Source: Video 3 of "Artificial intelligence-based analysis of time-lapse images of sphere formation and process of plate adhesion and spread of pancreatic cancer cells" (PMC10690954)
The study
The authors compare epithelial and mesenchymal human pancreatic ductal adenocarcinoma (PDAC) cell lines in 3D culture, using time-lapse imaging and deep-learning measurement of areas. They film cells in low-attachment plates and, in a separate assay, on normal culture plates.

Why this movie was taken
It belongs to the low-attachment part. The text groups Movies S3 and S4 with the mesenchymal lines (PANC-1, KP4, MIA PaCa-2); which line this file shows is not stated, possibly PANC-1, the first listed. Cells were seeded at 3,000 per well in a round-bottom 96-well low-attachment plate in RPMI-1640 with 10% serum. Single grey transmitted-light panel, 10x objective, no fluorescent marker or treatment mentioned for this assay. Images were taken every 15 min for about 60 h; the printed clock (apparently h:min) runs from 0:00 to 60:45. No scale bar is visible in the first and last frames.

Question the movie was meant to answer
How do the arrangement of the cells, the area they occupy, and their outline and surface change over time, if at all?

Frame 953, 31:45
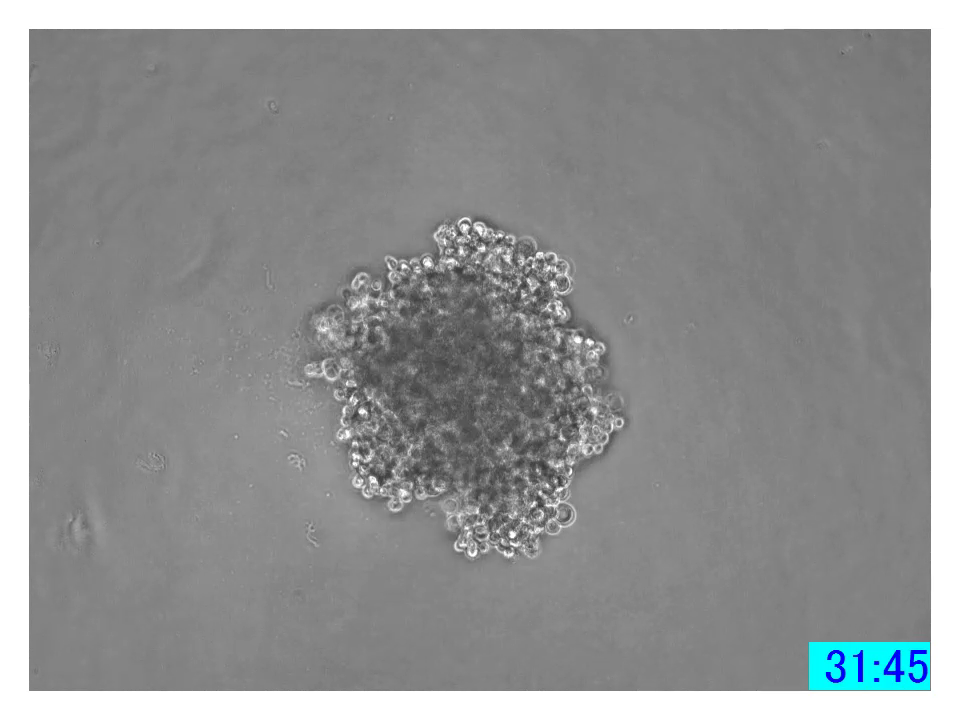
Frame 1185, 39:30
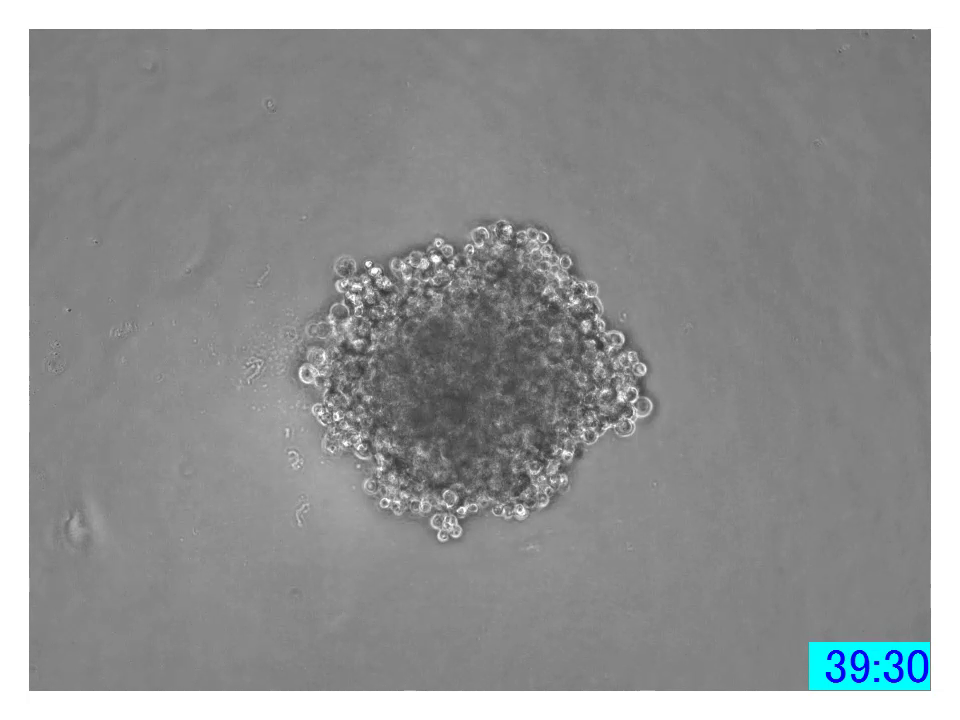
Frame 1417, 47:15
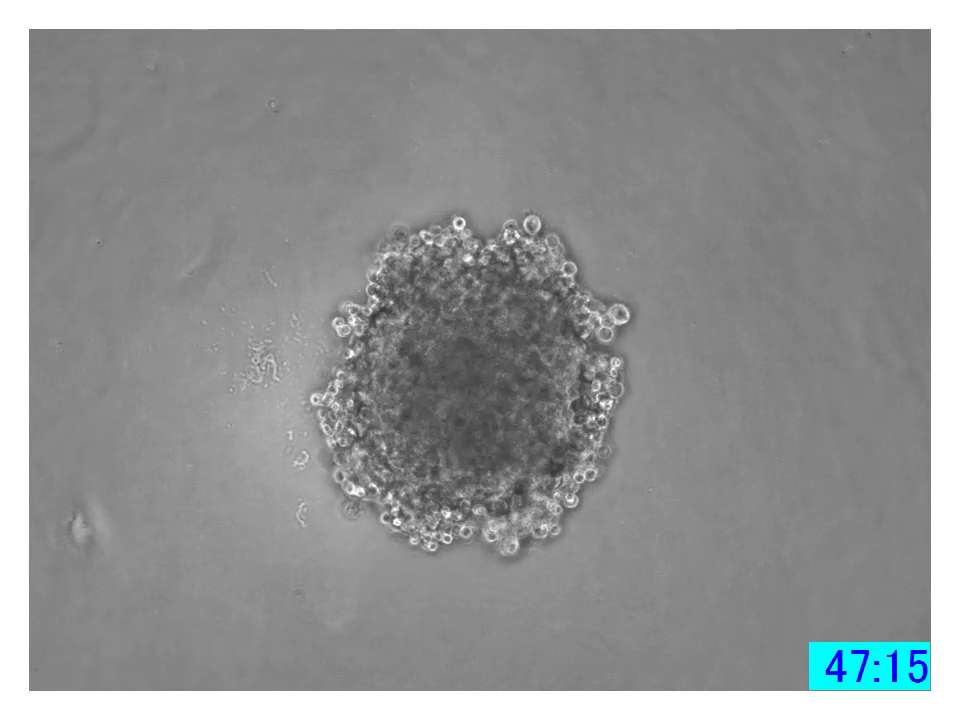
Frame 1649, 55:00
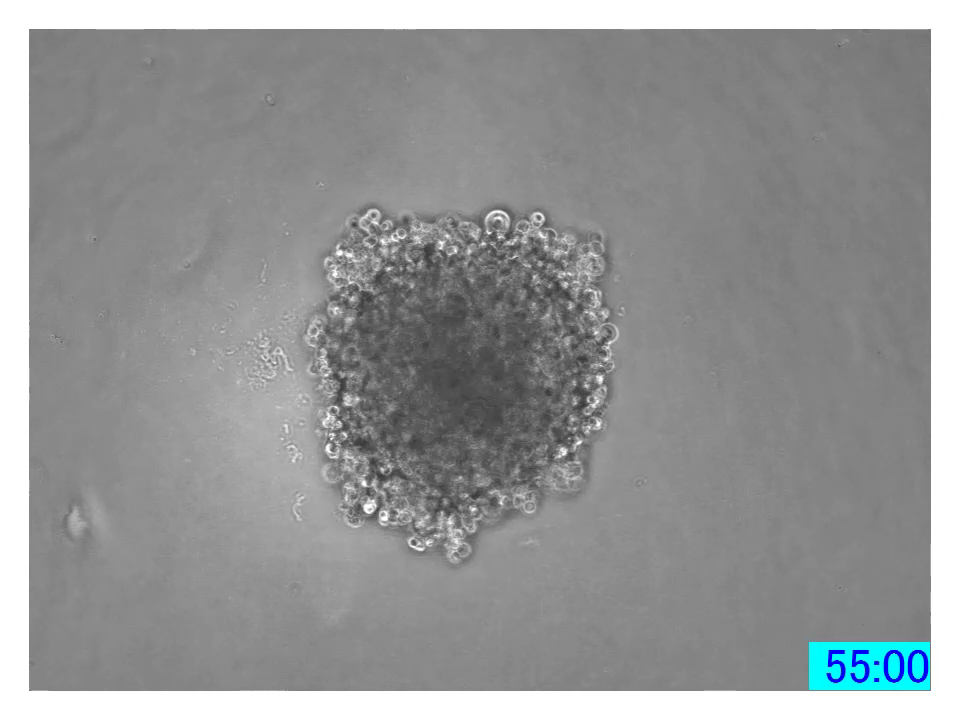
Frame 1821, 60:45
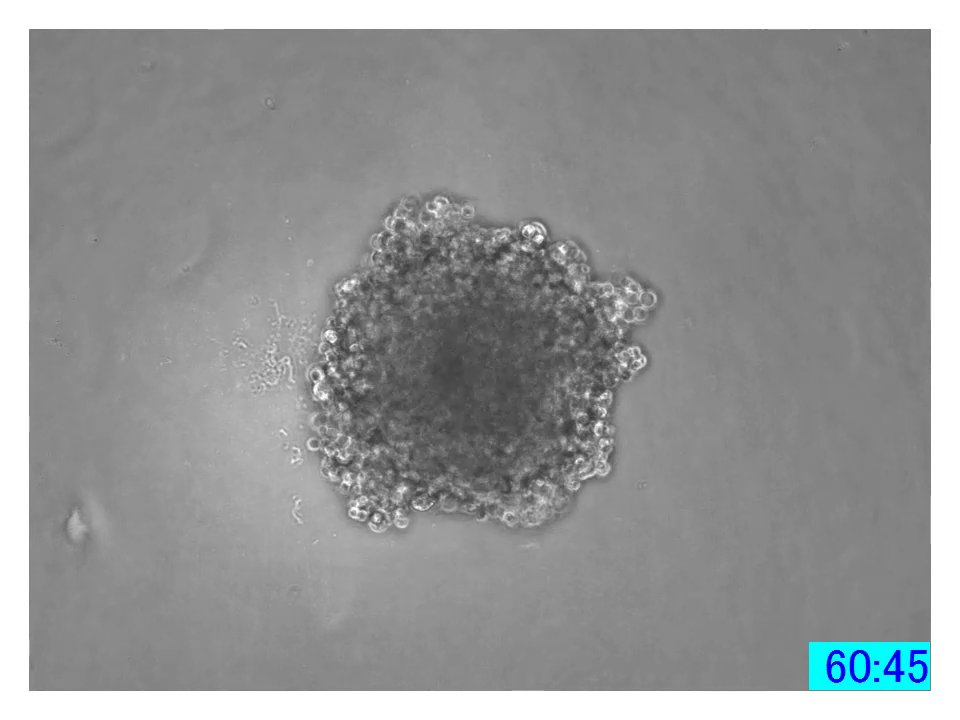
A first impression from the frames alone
The aggregate turns as one body, and the direction of turning appears to reverse between episodes. Seen: from about 35:00 to 44:00 the lobes travel the same way round the core. The lobe at the lower end climbs one flank while the lobe on the opposite flank descends, very roughly 60-80 degrees in total. Between about 55:00 and 58:00 the lower cluster and the opposite shoulder shift together by a smaller angle, apparently in the other sense. Fixed marks on the well floor do not turn, so this is not camera or plate rotation. Established: some epithelial spheroids and acini in matrix rotate persistently through coordinated motility. Inference: a large turn on a nominally non-adhesive floor, followed by a smaller opposite one, suggests intermittent torque. The source could be rim-cell traction, a changing mass imbalance as lobes form and retract, or convection. The background describes only area and outline, which would miss it.

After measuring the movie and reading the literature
A loose cancer-cell ball turns as one body
In one film, a ragged ball of pancreatic cancer cells on a low-stick surface turned as a near-solid body by about 100 degrees in nine hours and reversed direction several times, but whether the cells or outside disturbance drove it is untested.

The tests that would name the cause (fixed aggregates, free beads, motility inhibitors, neighbouring wells) cannot be run on these films. What can be tested is whether the aggregate turns.

It does, in the one aggregate filmed here. Turning was measured separately in core, middle, rim and floor. From 35 to 44 h the three bands turned 99, 99 and 101 degrees counter-clockwise while the floor stayed within 0.2 degrees. Direct one-hour matches, made without the step-by-step sum, give 96, 99 and 97 degrees. Core and rim step together (correlation 0.96), and inner texture follows the outline. Camera rotation and lobes sliding over a still core are excluded. The reversal at 55-58 h is real but small, 11-19 degrees; earlier ones of about -36 and +30 degrees are larger.

Some results limit the claim. At two-hour gaps matching weakens, in one interval failing in the core 3 of 3 times. The aggregate is near-rigid over an hour but reshapes over longer times, and the core ends about 20 degrees behind the rim. The motion is jerky, with 19% of steps against the main direction in the long turn. Steps carry a weak memory (0.26, p 0.001) and the angle spreads faster than chance, but with one- or two-hour blocks the long turn is only borderline unusual (p 0.04-0.09). I read this as random turning with short memory, not a sustained motor.

Large late turning occurs in 2 of 4 low-attachment movies, the other being PK-1, which turned 67 degrees clockwise at 41-55 h without step memory. PK-8 turned little and the MIA PaCa-2 disc hardly at all. A sphere attached to a normal plate did not turn (Video7), while a non-adherent PK-8 sphere did, early on (Video5). Turning thus does not sort with mesenchymal identity and is compatible with passive motion of any loosely held ball. KP4's large adhesion area (Figure 7) makes traction plausible, no more. Specks beside the aggregate do not circulate, but may be stuck; steps do not correlate between movies, but a shared run is not stated.

The paper mentions no rotation in the text searched and read; Figures 1, 3, 4, 5 and 7 show none, and Figure 4 points to KP4, not PANC-1. The nearest opened paper shows T84 colonies turning persistently as discs. What is left as new is one large, reversing aggregate on a low-attachment floor: a new case of a known kind, possibly passive.

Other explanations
1. Camera or plate rotation: excluded; floor intervals 0.6 deg or less.
2. Lobes growing and retracting on a still core: excluded; core turns equally.
3. Rim cells circling a still core: excluded over 35-44 h. Core lagged at 44-48 h (18 v 27 deg) and over the whole film (88 v 108 deg); slow slip or core tracking error, unresolved.
4. Fluid carrying the aggregate: not supported, not excluded. Specks outside it moved -0.19 +/- 0.17 px/step tangentially (1,070 links) against about 7.9 px/step at the rim; they may be stuck to the floor, links over 25 px were not counted, and links are not independent.
5. Shared mechanical kicks: no support; between-movie step correlations -0.10 to 0.13 (null SD 0.07-0.08; largest, 0.127, about 1.6 SD). Weak: a shared run is not stated.
6. Shifting mass in a round-bottom well or well-specific sloshing: untested, not excluded.
7. Out-of-plane rolling: not excluded as an addition; could explain part of the texture loss.

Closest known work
Nearest opened (passages): PMC9943890, T84 epithelial colonies rotating as a concerted disc. Same: whole-cluster turning, either sense. Differs: adherent, mostly flat epithelial clusters, one persistent direction each, outer cells said to drag inner ones, speed near zero at about 60 um diameter; its introduction cites breast acini and MDCK aggregates rotating in 3D. Left as new: one large mesenchymal-line 3D aggregate on a low-attachment floor that reverses repeatedly. 
Not opened, search openings only: PMC12442610, PMC5720821, PMC11285874 (other collective motion). Ten searches found no report of turning PDAC spheres; they cover titles and abstracts only, so absence is weak evidence.

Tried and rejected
Segmentations that caught the white image border, redone in a check. A script with no output, rerun as a check. Long-gap matching in this movie: ambiguous, not used for totals. Four +38 to +40 deg steps in Video5 with correlation 0.2 or less: tracking failures at abrupt sphere changes, dropped. Video2 floor shifts at 19-32 h (up to -8 deg): probably a moving speck, before its long drift. Speck tracers: no co-rotation, but not decisive.

